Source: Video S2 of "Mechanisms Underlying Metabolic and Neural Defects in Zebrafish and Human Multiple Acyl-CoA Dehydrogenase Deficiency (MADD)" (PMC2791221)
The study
The authors work with xavier (xav), a zebrafish line from a genetic screen. They map its mutation to etfdh, which encodes a mitochondrial enzyme that passes electrons from fatty acid and amino acid breakdown to the respiratory chain. In people, mutations in this gene cause the inherited disease MADD. The authors compare mutants with wild type in metabolism, nervous system development and behaviour.

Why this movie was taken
It is part of the basic description of behaviour. A group of xav mutant embryos at 48 hours post fertilization (hpf) is filmed together with high-speed video microscopy. A companion movie shows wild type embryos of the same age. This is a single greyscale view with no fluorescent marker; embryos appear dark on a pale background. No drug treatment is mentioned. Frame rate, total duration and scale are not given, and the caption does not say whether or when embryos were stimulated.

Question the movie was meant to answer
How often, and in what manner, do xav embryos move at 48 hpf?

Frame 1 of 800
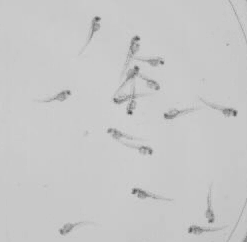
These are about sixteen zebrafish embryos, out of their chorions and free to move in a shared dish, each a small neuromuscular system still living off its own yolk. In wild type at 48 hpf, hindbrain neurons such as the Mauthner cells and their relatives drive spinal circuits that alternate left and right motor neuron firing, so trunk muscle bends the tail in waves. From other work, early spontaneous coiling has faded by this age; embryos mostly rest, with occasional brief bouts, and swim away when touched.

In xav mutants, loss of Etfdh should block electrons from fatty acid and amino acid breakdown from reaching ubiquinone. Because yolk supplies mainly lipid and protein, this could limit ATP, and toxic intermediates or defective neural development could also disturb movement. The film asks whether that changes how often or how the embryos move.

For now, the body plan looks grossly intact: each embryo has dark, pigmented eyes, a rounded yolk and a slender, straight or gently curved tail. None is in a tight C-bend, and their headings are mixed, with several tails overlapping. That suggests rest, but one frame cannot show whether they are paralysed, quiet or between bouts.

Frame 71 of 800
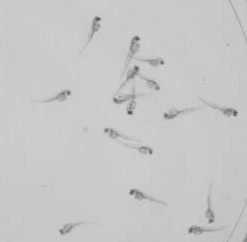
Two embryos contract their trunks while the other fourteen keep position and posture, so most of the group is still at rest. The upper one of the side-by-side pair holds still for about half the interval and then fires two short bursts. Its trunk bends away from its neighbour, to its right, three times; it straightens between bends and finally swings slightly the other way, toward its neighbour. Each burst slips it forward by about 4-5% of its length. Motor neurons on its right side clearly recruit muscle, and the left side probably fires weakly.

The solitary embryo below starts small tail beats at about the same time. Its tail curves mildly to its right, straightens and curves again every eight frames or so, and by the end the body has turned about 6° to its right and begun to advance, by roughly 7% of its length. Rhythmic bending rules out simple passive turning in the water, so a spinal swim rhythm is probably already running at low amplitude.

No stimulus is visible. The nearby loose particle drifts too slowly to explain these steps. Movement in two animals shows that nerve and muscle can act, but does not separate mutant from wild type.

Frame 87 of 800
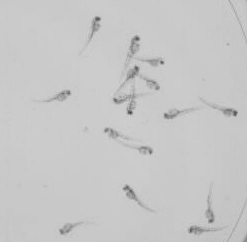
The solitary embryo below the side-by-side pair now swims with full strokes. Its tail curves strongly to its right, straightens, swings to its left and curves right again while the head swings in turn, and the body moves about a fifth of its length forward, ending on a heading about 20° from where it began. The small beats it started earlier have grown, as if more motor neurons join each cycle.

The alternation implies that motor neurons on each side fire in turn. In other zebrafish work, excitatory spinal interneurons drive each side and crossed inhibition helps silence the opposite one, although at this age the rhythm itself depends only weakly on glycine [PMC7029186]. Here, that circuit and its muscle output still work. Energy for the bout could come from substrates that bypass Etfdh, such as carbohydrate feeding complexes I and II.

The other fifteen embryos stay at rest, and no touch is visible, so this bout may be spontaneous. Its slight gain in distance could reflect weak drive or simply an early phase.

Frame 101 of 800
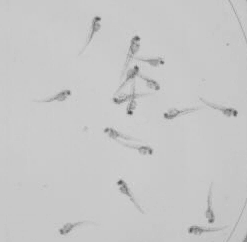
The same solitary embryo keeps swimming, with weaker strokes to its left than to its right. Its tail starts curved to its right, straightens and passes just left of its resting line, curves right again and ends nearly straight, about one and a half cycles at eight to ten frames per cycle. Its body moves forward another fifth or so of its length, spread evenly over the interval, and its axis turns about 13° to its right.

The left strokes are much smaller than the clear left swing just before. Motor neurons on both sides probably still fire in turn, but those on the right recruit more muscle, which would explain the steady right turn. The strongest right bend has also shrunk, so fewer motor neurons may fire on each cycle. The even advance argues against a bout that is already failing, whether from falling hindbrain drive or from muscle ATP shortage after Etfdh loss.

The continued travel makes the earlier slight gain look more like an early phase than failed propulsion. The other fifteen embryos stay at rest, so activity remains individual.

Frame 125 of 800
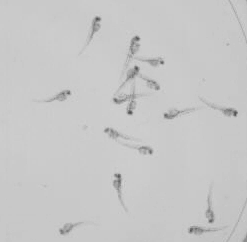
The solitary embryo is still swimming, and its bout keeps turning it. Its tail curves to its right, relaxes to nearly straight, then repeats this twice, about one stroke every eight to ten frames, while the body advances about a fifth of its length and the axis swings roughly 23° further to its right. Forward progress continues through the interval, so the rhythm is producing thrust.

Three right bends with no more than a straight tail between them fit stronger contraction of right trunk muscle, with left muscle acting only enough to bring the tail back. In zebrafish larvae, hindbrain spinal-projection neurons turn a swim by enlarging its first tail stroke, and later strokes are symmetric [PMC3752323]. A bias that lasts through many cycles, as here, therefore needs another cause: perhaps sustained uneven drive, unequal muscle, or the body resting tilted. Steady cycling means this animal's nerve and muscle can meet the energy cost so far, which argues against immediate fatigue but does not show normal endurance.

The other fifteen embryos remain at rest, neither joining nor reacting to it.

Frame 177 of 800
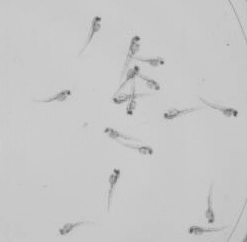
The solitary embryo is still turning right, and its bout is now weakening without slowing its rhythm. Its tail makes about seven more right-sided strokes, still every seven to ten frames, but each is shallower than before, and the tail returns only to nearly straight in between. The axis swings roughly 27° further right while the body advances no more than about a sixth of its length over twice as many frames, so thrust has fallen more than turning.

A steady rhythm with smaller strokes suggests that fewer spinal motor neurons fire on each cycle as hindbrain drive declines, while the spinal timing circuit holds its pace. At this body size water drag limits coasting, so the steady rotation comes from these continued weak strokes. A nearby particle drifts slowly the same way and may add a little to the advance.

The decline could be normal bout termination or early muscle fatigue from limited ATP; a prompt, vigorous second bout would argue against fatigue. The other fifteen embryos remain at rest.

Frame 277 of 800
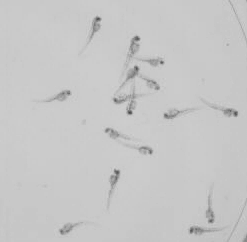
The solitary embryo has ended its bout and returned to rest. Its last stroke relaxes within about two frames, and then the body holds the same place and heading, nearly straight. The stop is prompt, as expected at this size, where water drag halts the body once tail strokes cease.

Probably the hindbrain drive has fallen below what the spinal rhythm needs, so motor neurons fall silent and trunk muscle relaxes. The bout lasted about 145 frames and some 17 strokes. Long, infrequent swimming episodes with small tail bends are usual for zebrafish at 2-3 days [PMC7029186], so its length alone is not a sign of the mutation. The loose particle nearby still drifts while the embryo stays put, which makes flow a weaker explanation for its earlier advance, although resting contact with the dish could also hold it.

No second bout follows, so the fatigue question stays open: wild-type embryos also pause between bouts. The other fifteen show no clear movement, so activity so far amounts to one sustained bout in one animal, plus two short bursts in another.

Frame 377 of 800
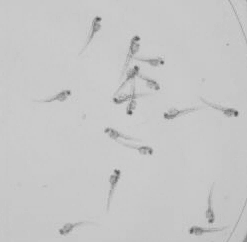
All sixteen embryos stay at rest through this interval: none bends its trunk, advances or changes heading, including the embryo that swam earlier. Its hindbrain and spinal swim circuits are probably still below the threshold for a new bout, with motor neurons mostly silent and trunk muscle relaxed. The loose particle keeps drifting slowly while the embryos hold position, so they probably rest against the dish floor.

In the central cluster, where several bodies and tails overlap, no embryo startles. If they are touching, steady contact is a weak stimulus, since touch responses in zebrafish generally follow a sudden change in contact.

This pause, about 200 frames, is now longer than the swim of about 145 frames that came before it. It fits the long rests of wild type at this age, but slow recovery of muscle ATP after Etfdh loss remains possible for the one swimmer. That explanation fits the others less well, because most of them rest without having moved in this movie.

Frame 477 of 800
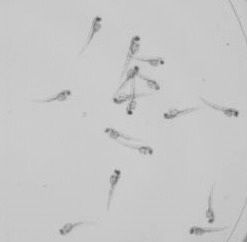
All sixteen embryos remain at rest: none bends its trunk, swims or changes heading, and the tails overlapping in the central cluster provoke no response. Their swim circuits have probably stayed below threshold, with trunk muscle relaxed. No embryo shows repeated twitching or a held tight bend, so there is no visible sign of seizure-like activity or sustained muscle contraction, although very brief or fine tremor could be missed.

The earlier swimmer has now rested for about 300 frames, twice as long as its bout lasted. Since this is high-speed video with no stated frame rate, that may be only a short time, well within a normal pause between bouts at this age. The longer rest therefore does not strengthen the case for slow ATP recovery after Etfdh loss. Whether these embryos are less ready to move, or simply unprompted, would need a touch test or the wild-type comparison.

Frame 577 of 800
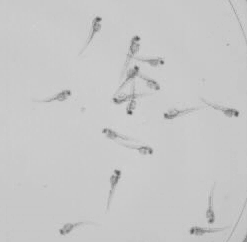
The upper embryo of the side-by-side pair, which moved near the start, twice breaks its rest with a brief left-right stroke. Early in the interval its head swings to its left, toward its neighbour, and within four frames its trunk bends more strongly to its right, away from its neighbour, before straightening. After some 25 frames of near stillness it does the same again, with a smaller left swing and a sharp right bend. Together the two strokes slip it forward about 6-7% of its length, and it then holds its new place.

Each event looks like a single cycle of swimming: motor neurons on the left fire weakly, those on the right fire strongly, and the rhythm then stops. So this animal can alternate sides but does not sustain it, unlike the other embryo's long swim. The nearby particle drifts slowly while these steps are abrupt, so muscle action is favoured over flow.

Contact with the neighbour's tail could have triggered it through touch-sensitive neurons, but no sudden contact is visible and the neighbour stays still. The other fifteen rest, so all movement seen so far comes from two animals. Whether such aborted swims reflect Etfdh loss cannot be judged without the wild type.

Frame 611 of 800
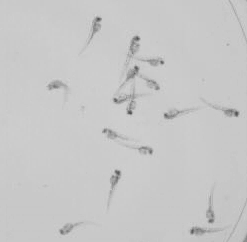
A third embryo, the isolated one to the side of the central cluster, breaks its rest with a fast, large turn to its left. It holds still until the last few frames, when its tail starts to shift. Two frames later its head has swung upright into a strong bend concave to its left while the tail still lies behind, blurred by speed; after two more frames the head points almost the opposite way from its resting heading, with the trunk still bent left.

Nearly simultaneous contraction along the left side of the trunk would produce this, probably mainly by fast muscle. In other zebrafish work, Mauthner cells and related reticulospinal neurons drive such C-bends, but large spontaneous turns can look alike, and no touch is visible. The nearby particle shifts by only about a hundredth of a body length as the embryo turns, perhaps from its wake.

Strong, rapid contraction therefore remains possible here; stored ATP and phosphocreatine could power it whatever Etfdh's state. Because this animal was rested, it does not test fatigue. The other fifteen stay at rest.

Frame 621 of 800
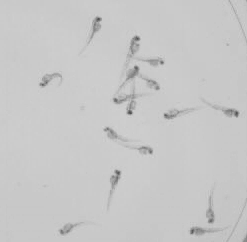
The third embryo continues its leftward turn. Its first strong bend has largely relaxed within four frames, the body moves forward by roughly a third of its length by mid-interval, and then the tail curls again on the same left side. This second bend is slower, concentrated in the rear trunk and tail, and held at the end as forward travel stops and the head swings further left. Probably fast muscle powered the opening bend, and left motor neurons then fired again with a turning bias. No right bend is seen, though one could fall between samples, so alternation is not shown here.

In the last two frames, the upper embryo of the side-by-side pair bends sharply to its right, away from its neighbour, as in its earlier strokes, but this time without a visible left swing first. It follows the turn closely, so a water disturbance could have prompted it, but the loose particle barely moves, its neighbour stays still and it has moved before without such a trigger; coincidence is equally possible. The other fourteen rest.

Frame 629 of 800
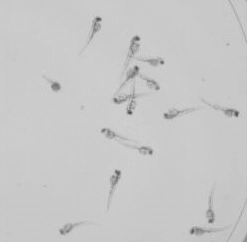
The third embryo relaxes its second left bend and then rotates into a very different posture. Its tail opens to a mild left curve by about four frames in, while the body slips slightly forward. Within the next four frames, the head blurs as it sweeps left and the animal becomes a compact, dark body with a short tail trailing behind. The axis has probably swung about a quarter turn or more, again leftward. The shortening fits a body pitched or rolled out of the dish plane, although a tight coil could look similar. Successive bursts of left motor neurons could drive the turn. Poor balance is a plausible addition, since wild type also lacks an inflated swim bladder at this age, so it need not reflect Etfdh loss.

The upper embryo of the pair straightens within two frames, its head swinging back just past the resting line, slips forward about 5% and then holds still. This is another single bend with little or no return stroke to the left. The other fourteen rest.

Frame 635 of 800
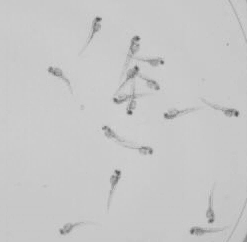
The third embryo is circling left rather than travelling, and it comes back to full length in the dish plane. Within two frames it forms another strong left bend, with the tail hooked back toward the head. One frame later it is nearly straight but still short, facing well over a right angle from before, and it ends in a mild left curve after turning roughly 60° further. Left motor neurons probably fire in repeated bursts, with weak right strokes or ones that fall between samples. The short yet straight posture favours body pitch over a tight coil for that moment, so the compact posture was temporary; while it was tilted, the side of a bend is less certain. Repeated strong bends argue against immediate muscle exhaustion, but looping could reflect turning bias or poor balance, in mutant and wild type alike.

The upper embryo of the pair bends again, concave away from its neighbour, after a pause of only a few frames. Their tails now overlap, yet the neighbour does not startle. The other fourteen rest.

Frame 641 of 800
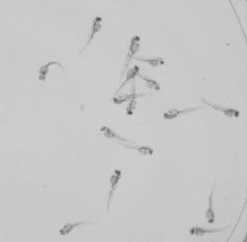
The third embryo fires another rapid left turn, this time after real forward travel. Its left bend deepens within two frames, then it straightens as the body advances about a quarter to a third of its length, and between two adjacent samples near the end it snaps into a wide left C-bend that it holds into the last frame. The head now points more than a right angle left of its starting heading. Probably left motor neurons are recruited almost together along the trunk and drive fast muscle. Because the body straightens between left bends and no right bend shows, right strokes are weak, absent or missed between samples.

So large a bend this late in the bout further weakens early exhaustion as an explanation, so the looping points more to turning bias or poor balance.

The upper embryo of the pair holds its right bend for about four frames and has only partly straightened by the end, slipping forward 2-3% of its length. Its right-sided contraction lasts longer here than in its earlier quick strokes. The other fourteen rest.

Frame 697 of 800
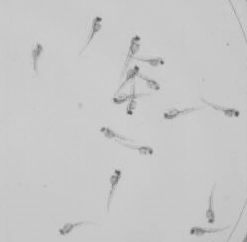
The third embryo keeps its bout going, and it now tumbles within about a body length instead of travelling. Its left C-bend tightens, and within eight frames it has opened into bends concave to its right that last about six frames, the first seen in this animal, so right motor neurons can act too. It then spends some twenty frames foreshortened, at times a compact dark body with only a short tail. A strong left coil follows, then a run of left tail curves over some fifteen frames, and it ends straight with its head roughly opposite to the start after a rapid shift of more than a quarter of its length.

Several bends on one side in a row, then several on the other, differ from stroke-by-stroke alternation, although faster strokes could fall between samples and body roll could swap the apparent sides. Pitching out of the dish plane explains the shortening better than a tight coil. Weak balance reflexes and the lack of an inflated swim bladder could contribute, as in wild type. Roughly 90 frames of activity argue against immediate energy failure.

The upper embryo of the pair finishes straightening, settles slightly forward and then holds still. The other fourteen rest.

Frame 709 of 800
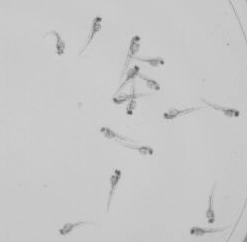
The third embryo now turns the other way, sweeping about 150° to its right in twelve frames. Right trunk muscle bends it within two frames, then it nearly straightens and moves forward. It stalls over the next four frames as the body shortens to a round profile with its tail still mildly curved right. It then lengthens and ends in a clear right tail curl, having travelled roughly half a body length or more overall.

Right motor neurons probably drive these bends. This supports the right bends seen earlier and weakens a fixed left-sided bias or one-sided motor deficit. Roll could still swap apparent sides during the shortened phase. The stall coincides with foreshortening, so pitching probably redirects thrust out of the dish plane, which fits poor balance better than failing muscle. Renewed movement about 100 frames into the bout is further evidence against early exhaustion.

The nearby particle barely moves, arguing against flow. The other fifteen rest, including the upper embryo of the pair.

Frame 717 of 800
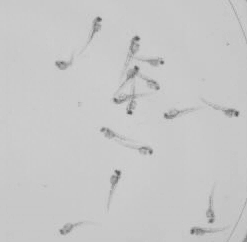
The third embryo carries its right turn further. Its axis swings nearly another quarter turn within three frames, as the already right-curled tail becomes a short hook on the same side, and then turns little more. Right motor neurons probably keep trunk muscle contracted through the turn, or fire again between samples. No left bend is seen, so alternation is still not shown here, though the brief gap could hide one.

After turning, the embryo shifts roughly a fifth of a body length toward its left flank rather than along its heading. A tail pushing water to the right would drive the body that way, and the nearby particle hardly moves, so muscle is favoured over flow. The body looks short and rounded, so it is probably pitched or rolled and bend side is less certain. Such poorly directed thrust fits weak balance or an unopposed turning bend better than exhaustion, but does not isolate an Etfdh effect. The other fifteen rest.

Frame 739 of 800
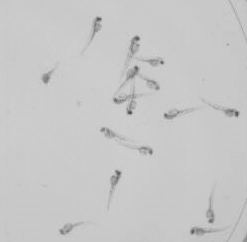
The third embryo reverses its turn, switching from right-sided to strong left-sided contraction. Its head first swings roughly 90° further right while the tail relaxes to a mild right curve. The trunk then snaps into a strong right C-bend that carries the head further right, and two frames later it forms an equally strong left C-bend with the head pointing almost the opposite way. Over the next four frames the head turns well to its left, with the tail still curved left.

This is the clearest switch between sides in this animal so far, two full C-bends on opposite sides within two frames, so motor neurons on both sides can be recruited in quick succession, which further weakens a fixed one-sided deficit. Slow sampling and possible roll still prevent calling it regular alternation.

The body then folds into a compact U, probably a tight coil, though tilt may contribute. As it opens, the embryo moves head-first by about 35-40% of its length, so recoil of the tail probably adds thrust. Such vigour about 130 frames into the bout argues against early muscle exhaustion, but not against abnormal coordination. The other fifteen show no clear swimming or turning.

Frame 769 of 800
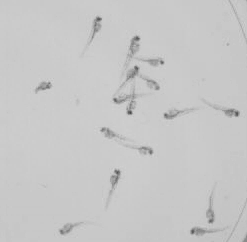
The third embryo makes one more rapid reorientation and then largely stops travelling. It first moves on along its heading, foreshortened almost end-on, for about four frames; two frames later its head points nearly the opposite way, so the reversal probably went through a pitched posture rather than a flat turn. The tail then curves to its right for a few frames while the head swings about, ending 30-45° further right, so right motor neurons probably fired last.

For the next twenty frames it stays almost in place. Its body shortens and slowly lengthens again while a mild right tail curve remains. Slow foreshortening with little thrust fits a poorly balanced body pitching as hindbrain drive wanes, though a held, weak right-sided contraction could contribute. Ordinary bout termination is enough to explain this after some 160 frames; muscle fatigue is now possible, but not demonstrated.

The earlier solitary swimmer keeps its head and trunk within about 1-2% of a body length, while the tip of its tail shifts slightly to its left early in the interval. That could be a faint tail flick or water moved by the third embryo. The other fourteen rest.

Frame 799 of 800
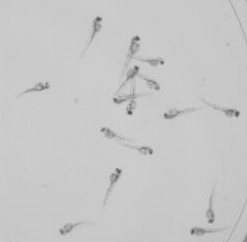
The third embryo has stopped swimming and is settling flat. Over thirty frames its visible length nearly doubles while its head holds almost the same place and heading, and only a mild right tail curve remains. With no stroke visible, its motor neurons are probably mostly silent and the pitched body is sinking passively onto the dish floor. This supports tilt over a held coil for its earlier shortening. Fatigue cannot be told from a normal bout ending.

The earlier solitary swimmer makes a brief tail flick. Its tail swings to its left and then curves to its right within about four frames; the body slips forward about 4% and ends turned 5° or so to its right, then holds still. So its swim muscle works again after a rest of almost 600 frames, though one stroke does not test endurance. The loose particle drifts too slowly to explain it. The other fourteen rest.

Overall, three of sixteen embryos moved actively, through brief strokes, one slow swim and one long, poorly directed bout. These mutants are therefore not all paralysed, but only the wild-type film can show whether Etfdh loss changes how often or how they move.

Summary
In zebrafish at 48 hpf, hindbrain neurons drive spinal circuits whose motor neurons contract trunk muscle on each side. Loss of Etfdh should limit ATP from fatty acid and amino acid breakdown, but some embryos here still move actively. Times are frame numbers, as the frame rate is unknown.

Thirteen of the sixteen embryos rest throughout, with no more than slow drift. One solitary embryo starts small tail beats from about 33 and swims slowly until about 178, one stroke every eight to ten frames and mostly right-sided; it alternates clearly around 79-87 and turns about 90° to its right. The upper embryo of the pair makes short bursts at 41-49 and 59-65. All then rest from about 180 to 492. The pair embryo makes single left-right strokes near 497 and 526, and right bends at 621 and 633-641. From 607 a third embryo starts a fast left turn, then loops, tumbles and uses both sides until about 750. By 799 it lies flat and still. The first swimmer makes one tail flick at 775-781.

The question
The movie answers this partly. Movement is infrequent and individual: three of sixteen embryos move in 800 frames, and none for about 300 of them. Its manner varies between a slow turning swim (33 to 178), brief strokes with little advance, and one long, vigorous but poorly directed bout (607 to 750). The mutants, if the file is correctly assigned, are therefore not all paralysed, and two sustained activity.

In the companion wild-type film of equal frame count, seven of eight embryos never move. The eighth darts away at 785, covering about 0.7 body length in two frames and leaving view within six frames. Rest is thus normal at this age; what differs is that no mutant movement carries the animal away. With one wild-type bout, this is a contrast to test, not a measured deficit. Without a frame rate, I cannot give bouts per minute or tail-beat frequency, and without a known stimulus, I cannot call movements spontaneous.

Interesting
1. The third embryo's body shifts add up to roughly seven body lengths over about 145 frames, partly from tilting, yet it ends only half a body length from its start with nearly its original heading. It often bends several times on one side before changing to the other. Poor balance or faulty left-right coordination could cause this. I am confident of the poor travel, which the wild-type dart does not share, but not of the cause. Side-view high-speed filming with spinal motor nerve recording, in both genotypes, would separate them.

2. The solitary swimmer keeps a right-sided bias through some 17 strokes, while its rhythm holds and its strokes shrink. In wild-type larvae, hindbrain turning neurons enlarge only the first stroke [PMC3752323], so lasting uneven drive, unequal muscle or tilt is more likely. Confidence is high for the bias, low for the cause. Recording left and right motor nerves during bouts would test it.

3. The upper embryo of the pair repeats strokes of one cycle or less, strongest away from its neighbour. Aborted swims, residual coiling or touch responses are possible. The neighbour never visibly startles, but contact is unproven. Confidence is high that the strokes are active, low on cause. Isolating such embryos, imaging motor neuron calcium and giving calibrated touches to mutants and wild-type siblings would test this.

